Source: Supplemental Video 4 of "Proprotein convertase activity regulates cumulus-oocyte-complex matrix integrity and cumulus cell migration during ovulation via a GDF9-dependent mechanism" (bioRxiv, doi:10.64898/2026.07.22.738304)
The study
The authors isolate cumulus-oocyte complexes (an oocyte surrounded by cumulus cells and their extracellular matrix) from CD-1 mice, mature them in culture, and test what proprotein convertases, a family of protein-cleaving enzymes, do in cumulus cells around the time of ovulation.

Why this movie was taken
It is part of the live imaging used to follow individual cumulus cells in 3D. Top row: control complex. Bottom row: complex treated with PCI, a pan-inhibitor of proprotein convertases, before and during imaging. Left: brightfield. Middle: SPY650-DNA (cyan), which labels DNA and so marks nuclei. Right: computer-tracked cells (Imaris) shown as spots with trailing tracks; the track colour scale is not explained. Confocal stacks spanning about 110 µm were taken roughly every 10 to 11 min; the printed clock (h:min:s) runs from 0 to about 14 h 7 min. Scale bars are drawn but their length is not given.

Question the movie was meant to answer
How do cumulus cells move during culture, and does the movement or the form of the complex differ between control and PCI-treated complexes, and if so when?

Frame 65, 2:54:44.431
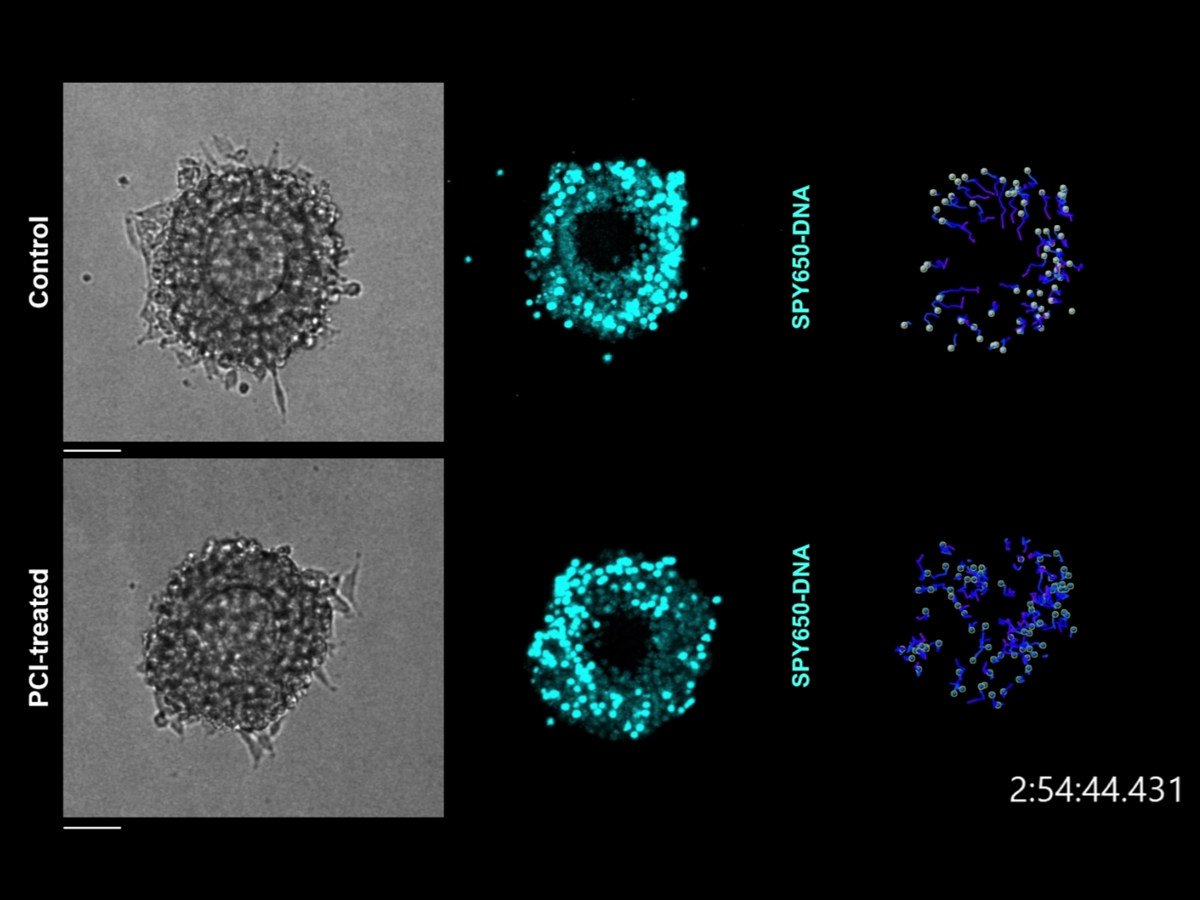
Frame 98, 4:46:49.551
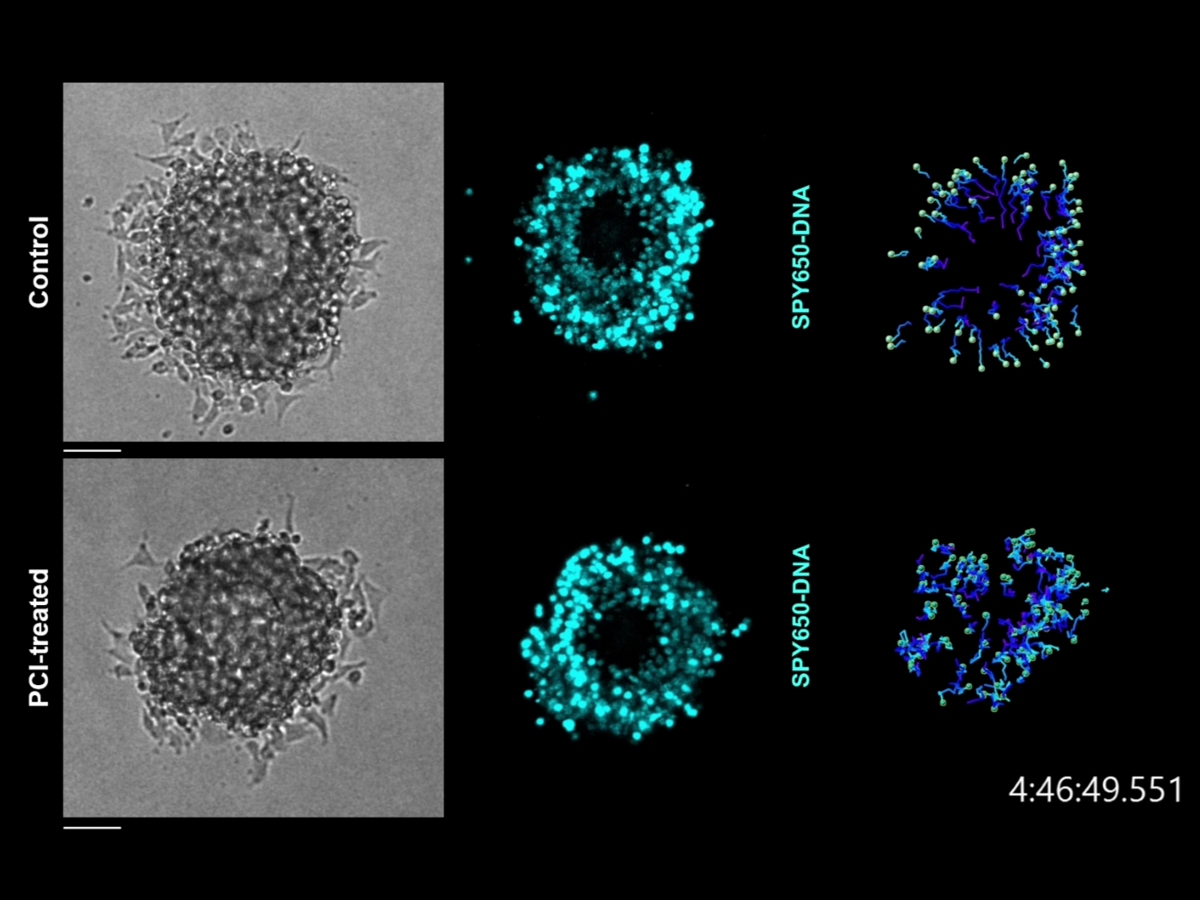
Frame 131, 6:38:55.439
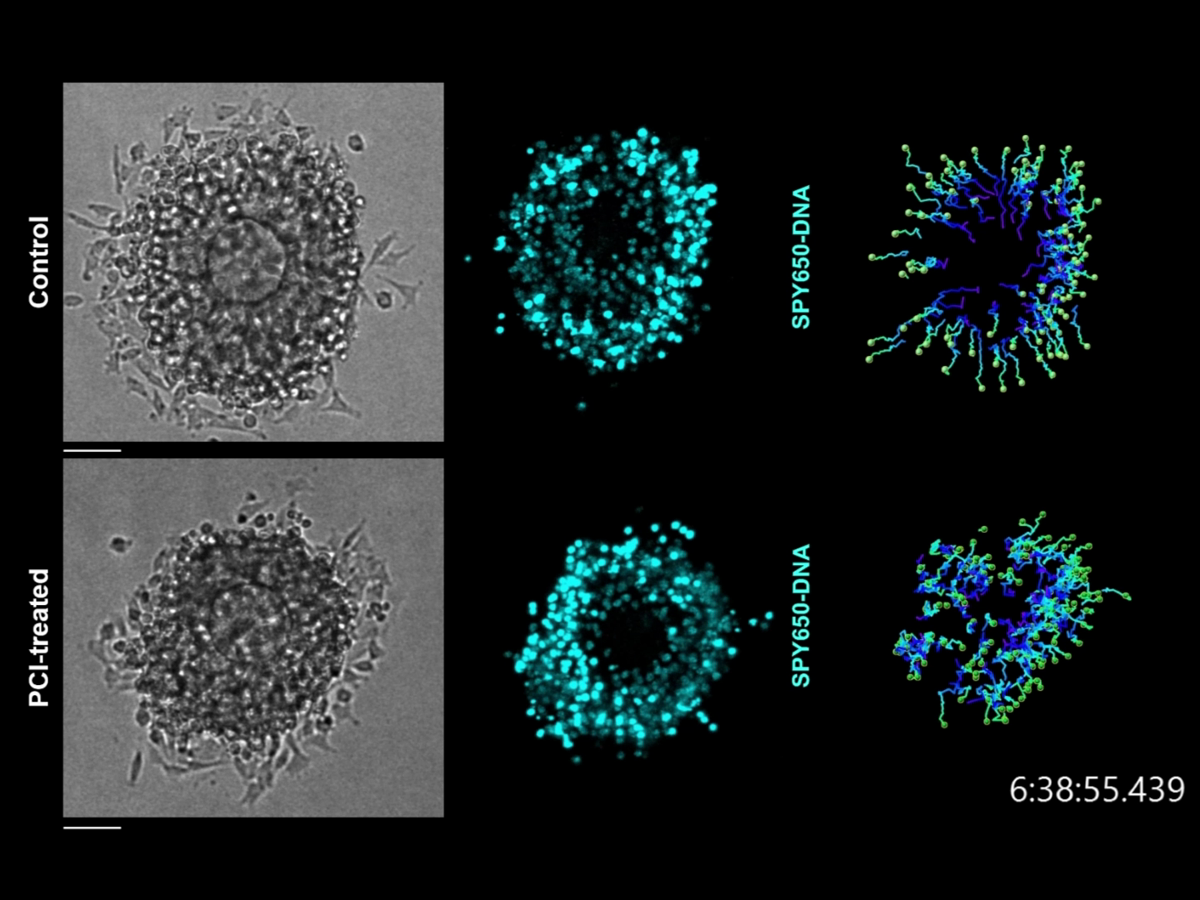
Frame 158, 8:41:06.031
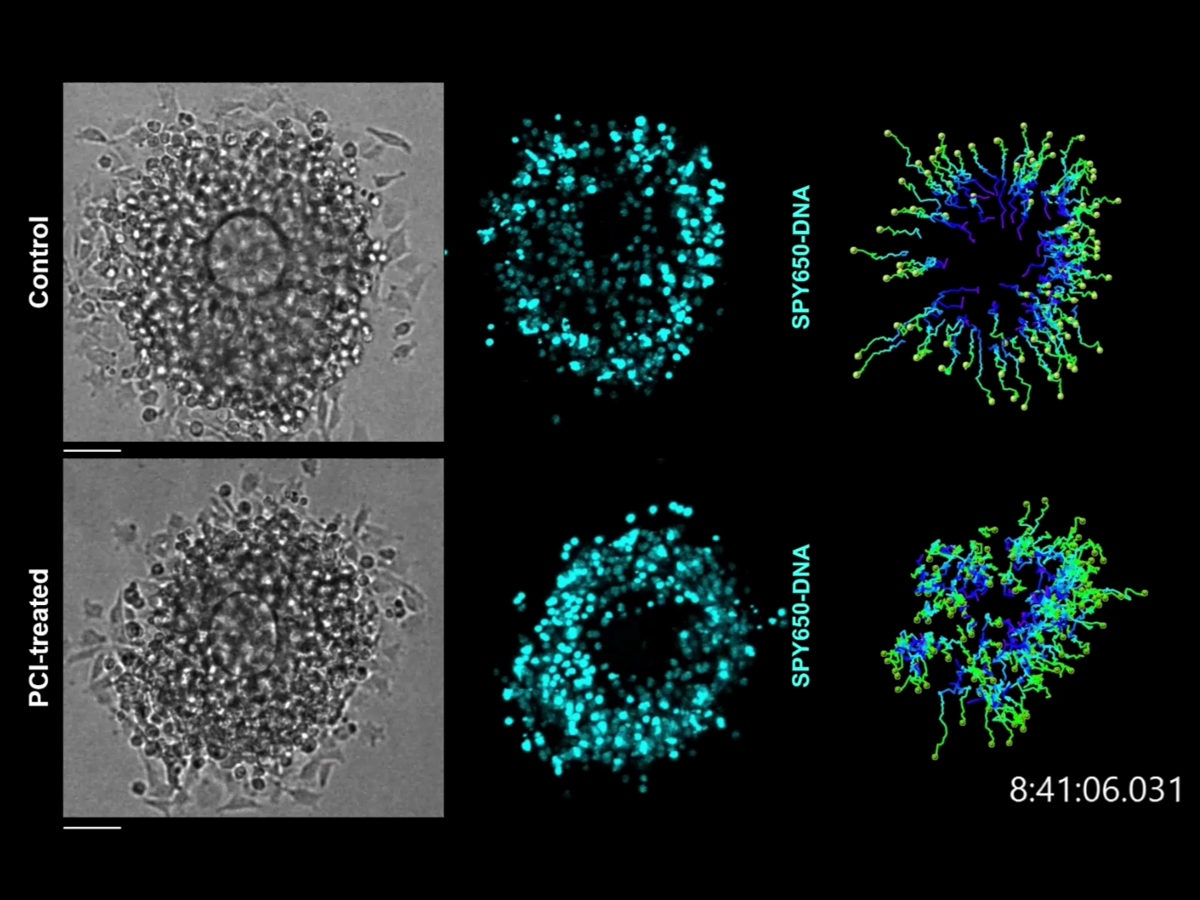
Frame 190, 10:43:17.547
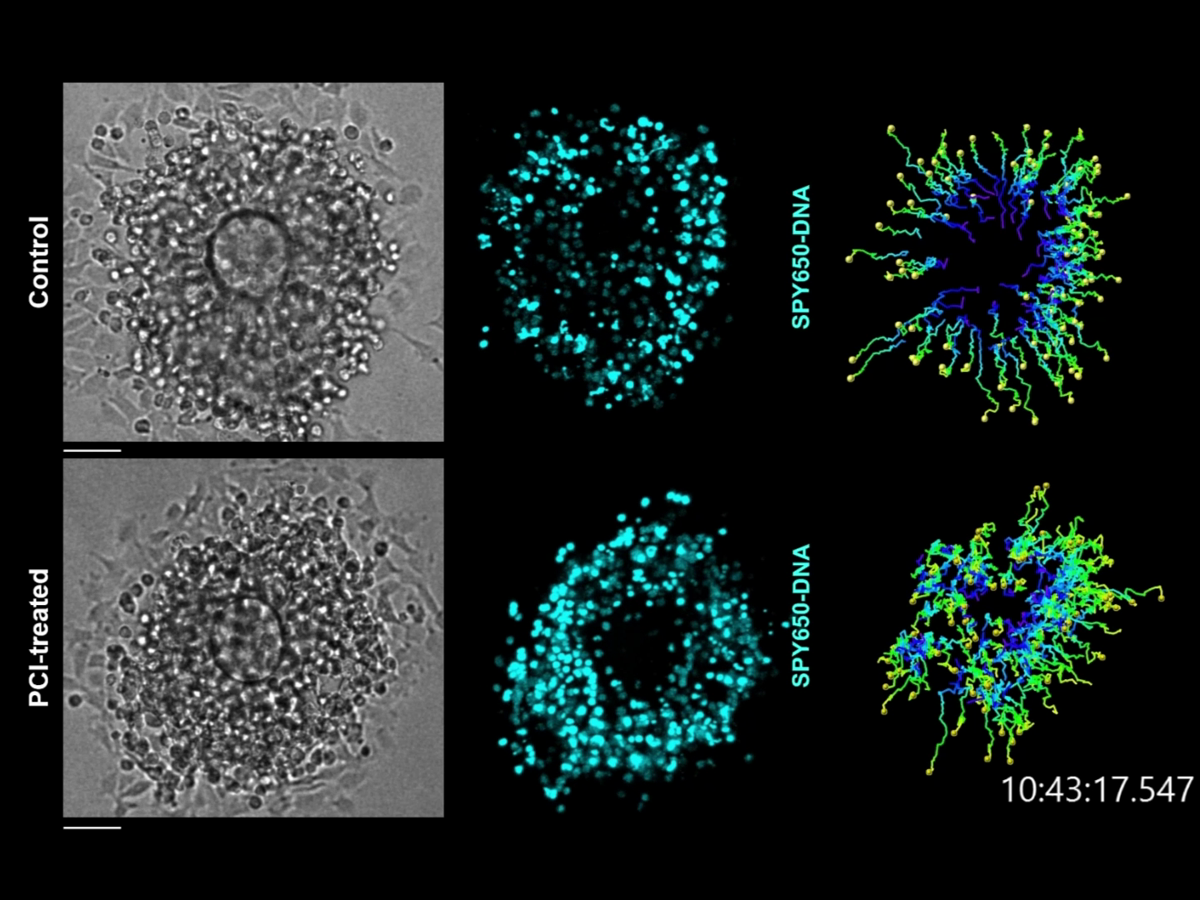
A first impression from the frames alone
SPY650-DNA shows a hollow over the oocyte while brightfield still shows the oocyte veiled by cells. Seen: labelled nuclei disappear from over the oocyte by about frame 57 in the control and 57-64 with PCI. In brightfield, the PCI-treated oocyte is then largely hidden by granular cells until about frame 185, and the control oocyte is partly veiled until about frame 128. In the control, central nuclei look small and dim (frame 43) before they vanish, rather than being seen to slide sideways. Inference: the hollow may not be a cell-free oocyte pole. The cap cells may have left the imaged depth as the coat settled, lost detectable dye, or remained on the far side of the oocyte. The alternative is that one cap truly cleared while cells on the other side veil the oocyte. This bears on the earlier notes' reading of cells clearing the oocyte pole.

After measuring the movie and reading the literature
Nuclear-dye hollow does not prove bare oocyte
In both of the two complexes filmed, dye-labelled nuclei disappear from over the egg between about 1.2 and 2.7 hours while brightfield shows the egg becoming harder to see, so the dark centre cannot be taken as a bare egg, although the side views needed to say where the cells went are missing.

The deciding test, a side view of the stacks, cannot be run on this flat movie, and the test that could be run went against the simplest story. That limits what follows to two complexes, one control and one PCI-treated.

The observation stands in 2 of 2. Nuclear signal over the oocyte falls from 91 to 4 (control, frames 36-53) and 46 to 1 (PCI, 36-59) while the surrounding ring brightens. The hollow is about 31 px in radius by frame 65, roughly 1.2-2.7 h into imaging, in both, so it does not mark the inhibitor. Brightfield goes the other way: rim contrast falls from 57 to 29 (control) and 61 to 24 (PCI), lowest at frame 71. The veil overlaps the opening but lags it. The control rim is crisp by 122; PCI recovers in part from 116-155 and fully by 178.

How do the central nuclei go? Bright outer nuclei shift aside and uncover small dim inner ones. When those clear, most fade or lose their match: 11 of 17 in the control, 14 of 23 and then 11 of 18 in PCI, against 4-7 of about 67 in the ring. The six kept in the control all moved outward; in PCI only two of nine did. The matching is weakly specific, but it favours the first reader's remark that nuclei dim and vanish rather than simply slide.

The best reading, at about 0.55, is a one-sided, depth-limited record. Inner cap cells on the lens side leave partly outwards and partly in depth; far-side cells persist and veil the oocyte in brightfield but are barely recorded. The stack spans about 110 um while the complex is about 155-160 um wide if the unlabelled bar is 50 um. None of the mechanism is shown. Two measurements speak against it: PCI has the denser veil but fainter haze in its hollow, and the control haze peaks after the rim is weakest. Depth loss without clearing, clearing of both poles, and local dye loss all remain open.

The other three movies opened have no DNA channel; early veiling is visible by eye, but the automatic score was inconclusive. Sup Fig 1 shows similar blurring at 4-8 h. Fig 6B draws a central opening at 0, 8 and 14 h without comment, and the passages read discuss neither feature. PMC9562117, opened, removes the cumulus to see meiotic stage accurately. Tracks under 6.5 h were excluded, so early-lost cap cells may be under-represented, an inference. The value is a caution about imaging, with little new biology.

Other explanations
(a) Cap nuclei leave the recorded depth, or the stack shifts relative to the complex, with no clearing of either pole (about 0.2). For: fading or loss of most central nuclei, PCI patch flow only -0.4 to 0.4 px at 12-32 px radius over 50-56. Against: ring stays bright; hollow-edge nuclei stay sharp.
(b) Both poles truly cleared; veil is defocus or scatter (about 0.15). For: a focus shift alone weakens a rim; absence of nuclei in a 110 um projection is what clearing would give. Against: cell-sized texture directly over the oocyte, strongest in PCI.
(c) Local dye loss or cell death at the centre (about 0.1). Ring brightening rules out global bleaching, not a local loss; a check shows central fading. Against: the edge opens outward over intact nuclei.
(d) The haze is oocyte cytoplasm, oocyte DNA or scatter; not excluded, so haze is not counted as support.

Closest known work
Nearest opened: the source preprint (PMC13419792, read by DOI), same data, central opening drawn without comment. Nearest other paper opened: PMC9562117 (passages), mouse complexes matured under time-lapse at 11 focal planes, with cumulus removed so the meiotic stage could be seen accurately; same: the coat hides the oocyte; differs: no nuclear label, no hollow. What is left as new is only the timing mismatch between nuclear projection and brightfield in these two complexes. Not opened, abstracts only: PMC10239409, PMC10652338 (expansion kinetics), PMC11473928 (proteases and migration). Searches surfaced no nuclear-labelled record of cap clearing. Signal loss with depth in confocal imaging is established knowledge.

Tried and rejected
Against or weak: (1) Pure lateral sliding: rejected as sufficient by; patch flow in PCI at 12-32 px was 0.2-0.4 px (50-53) and -0.4 to 0.1 (53-56) while the thresholded radius jumped 11 to 24 px. (2) That radius is unreliable in PCI before frame 50 (22 px at frame 38, 9.5 at 44), because inner nuclei are dim. (3) Nearest-neighbour linking: outward 0.3-0.7 px in control, mixed in PCI; biased low. (4) Per-nucleus matching: rotated null passes for many nuclei, so displacements are weak evidence; fading is firmer. (5) Haze as far-cap nuclei: undercut by fainter haze in PCI and by timing. (6) Dim central width 4-5 px versus 7.5-8.5 px at the edge is partly display saturation. (7) Rim detector failed on the late oval PCI oocyte. (8) Rim score in other movies: no consistent dip in Video 5; small median dips in Video 1 (38.5 to 33.5; 37.5 to 31.5), inconclusive. (9) Late control outlines mis-segmented. My first draft called hollow and veil exactly simultaneous; they overlap, with the veil lagging.

